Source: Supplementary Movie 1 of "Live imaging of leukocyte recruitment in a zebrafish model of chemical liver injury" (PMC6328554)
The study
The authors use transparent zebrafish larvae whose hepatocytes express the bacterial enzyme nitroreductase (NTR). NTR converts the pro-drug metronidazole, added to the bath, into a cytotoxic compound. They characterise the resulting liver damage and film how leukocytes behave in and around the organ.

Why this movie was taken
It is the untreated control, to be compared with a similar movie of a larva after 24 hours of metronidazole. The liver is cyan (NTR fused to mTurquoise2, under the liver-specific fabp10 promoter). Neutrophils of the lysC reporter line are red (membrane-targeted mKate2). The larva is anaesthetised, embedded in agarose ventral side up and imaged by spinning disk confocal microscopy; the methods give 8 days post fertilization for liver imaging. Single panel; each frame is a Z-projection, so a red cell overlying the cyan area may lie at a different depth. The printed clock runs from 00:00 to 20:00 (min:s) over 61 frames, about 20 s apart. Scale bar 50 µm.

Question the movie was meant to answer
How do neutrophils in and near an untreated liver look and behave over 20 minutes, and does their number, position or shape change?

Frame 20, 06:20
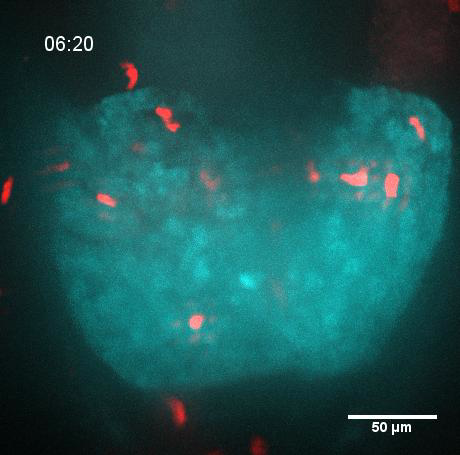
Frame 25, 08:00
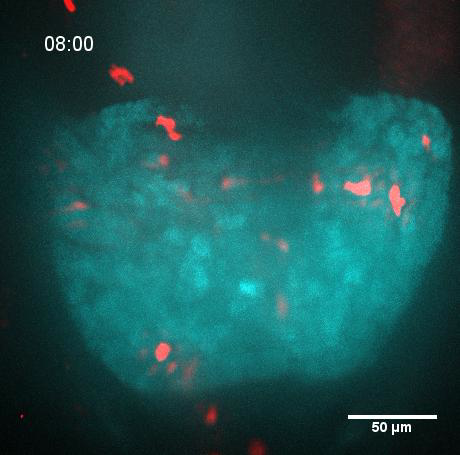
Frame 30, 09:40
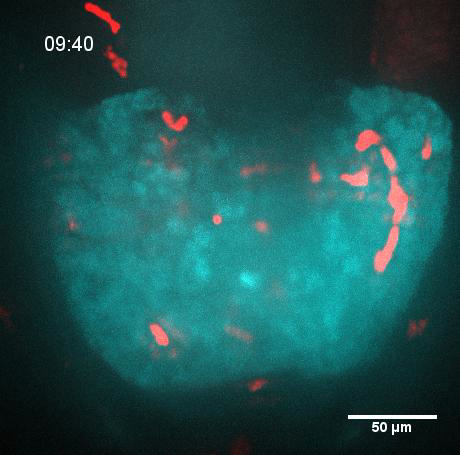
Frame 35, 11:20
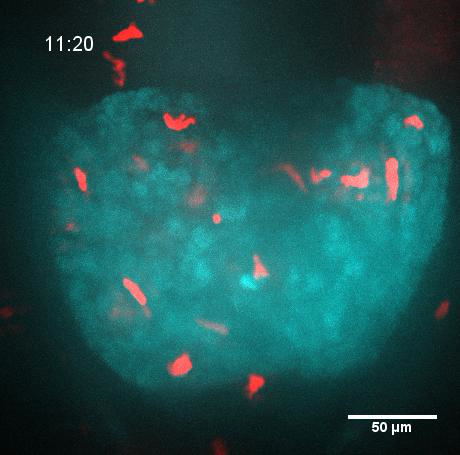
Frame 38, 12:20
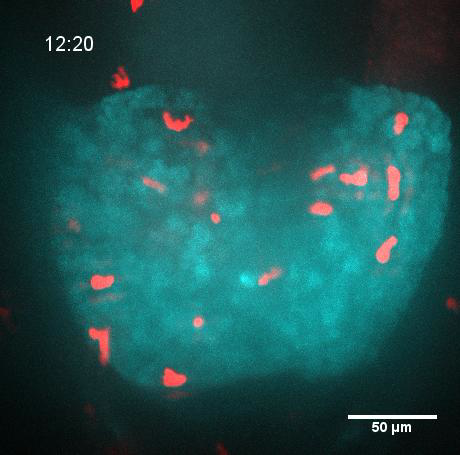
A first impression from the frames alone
Two neutrophils about seven minutes apart retrace the same bent route and repeat the same shape sequence. Seen: at 05:40-06:20 a neutrophil sharpens from a faint smudge into a round spot. It stretches obliquely (07:20), is compact about 20 µm caudolaterally (08:00), then becomes a rod tilted the other way and heads forward and laterally (09:40-10:00). At 12:20 a second neutrophil appears as a round spot within about 2 µm of the first one's starting point. It becomes a teardrop and dumbbell (13:00-14:00), is compact near the same bend (15:00), and becomes a rod at nearly the same place and angle (15:40-16:00). Each passage takes about four minutes. The notes describe these cells separately; the route reuse in the summary concerns other places. Inference: a deep vertical channel opens into a bent sinusoid, and vessel geometry dictates position, pausing and shape. If so, much of the 'repolarisation' here may be moulding by the vessel rather than a cell decision. A trail left by the first cell is less likely but possible.

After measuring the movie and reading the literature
Neutrophils reuse the same bent channel in liver
In one living, untreated fish liver, two white blood cells about seven minutes apart followed the same bent path with similar outlines at matching places, probably because both moved through the same narrow passage, though no vessel was labelled to prove it.

What cannot be tested comes first: no vessel is labelled and only a projection is available, so the sinusoid, its depth and vessel moulding remain inference. The cyan channel shows no dark line on the route, without a positive control.

What is seen is clear. Two neutrophils in one untreated liver, seven minutes apart, follow one bent route. The second cell's 11 centroids lie a mean of 1.3 µm and at most 2.3 µm from the first cell's path over about 40 µm, with drift near 1 µm or less. Both are round at the start, become rods about 19 µm long at -56° and -58°, shorten at the bend, and leave as 18 µm rods at +34° and +40°. They are almost certainly different cells, since the first is still tracked elsewhere when the second begins.

The earlier frames change the reading. A dim spot, probably the first cell, runs the same segment backwards in frames 12-17, and a cell in frames 1-2 lies about 4 µm from the route at nearly the same angle. The second cell enters sideways from another branch. So a shared passage with a junction explains the repeat, a trail is unnecessary, and the proposed vertical channel has no support.

The repeat is incomplete. The first cell stays about two minutes at the bend and overlaps a third arm; the second passes in about two frames.

Is it more than chance? Among 210 pairs from 21 moving tracks, 3 lie within 3 µm against a median of 84 µm, and not all are independent. One is a clear second case, with a similar rod at the same place and angle about four minutes apart. The reported pair scores 3.8 µm over whole tracks because of the separate entry branch. The metronidazole movie has one further case. Route reuse is therefore real in these few events, not shown to be general.

Rods lie along the path in most of 181 cell-frames (median 11°, shuffled 45°; 35% exceed 25°). Freely crawling neutrophils also align with their path, so this does not show that the vessel, rather than the cell, sets the shape.

The paper counts neutrophils and does not report tracks in the text and figures opened. The nearest opened source describes iNKT cells crawling along mouse liver sinusoids without directional bias. This is a new, small example of a known kind.

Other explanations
1. Trail or conditioning by the first cell. For: same direction 7 min later. Against: probable reverse use and an earlier cell on or beside the limb; cell 2 entered by another branch. Not directly tested. About 5%.
2. Chance or projection of different depths. For: z-projection, post hoc pair, few close pairs. Against: 1.3 µm plus matching angles. About 8%.
3. Passive carriage by flow with lodging. For: abrupt disappearance at f49-50, smear in f3. Against: passage over minutes and a reverse pass. About 7% as main cause; flow untested.
4. Same cell returning. Against: cell 1 is tracked to (101,281) in f38 when cell 2 is at (197,322). Very unlikely unless tracks were swapped.
5. Perisinusoidal or between-hepatocyte crawling along fixed anatomy. Not separable here; included in the 80% but not in the 65%.
6. Drift, repeated frames or splice. Excluded.

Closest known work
Nearest opened: PMC7527534 (by keyword), review: hepatic iNKT cells crawl slowly along mouse liver sinusoids without directional bias (citing Geissmann 2005). Same: leukocytes moving along the sinusoid network, both ways. Differs: mouse, iNKT cells. Left as new: only a position-matched repeat of route and outline by neutrophils in a larval zebrafish liver, with the vessel inferred. 
PMC1073691 (Geissmann 2005): tried, not in the open collection. 
PMC7197716 (opened by keyword): neutrophil density in 7 dpf zebrafish livers, no routes in passages read. 
PMC12140350 and PMC13419584: abstract openings only; confinement deforms neutrophils, in an engineered system and in lung capillaries.

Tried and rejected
Checks gave no output and were replaced. A dark-channel search in cyan gave nothing; the largest 'dark' hits included the scale bar region, so it is not a validated test. Counts of revisited pixels were set aside because of red inclusions and regions outside the liver. Dropped: the vertical channel, an identical sequence throughout, and the use of rod-path alignment as proof of moulding.

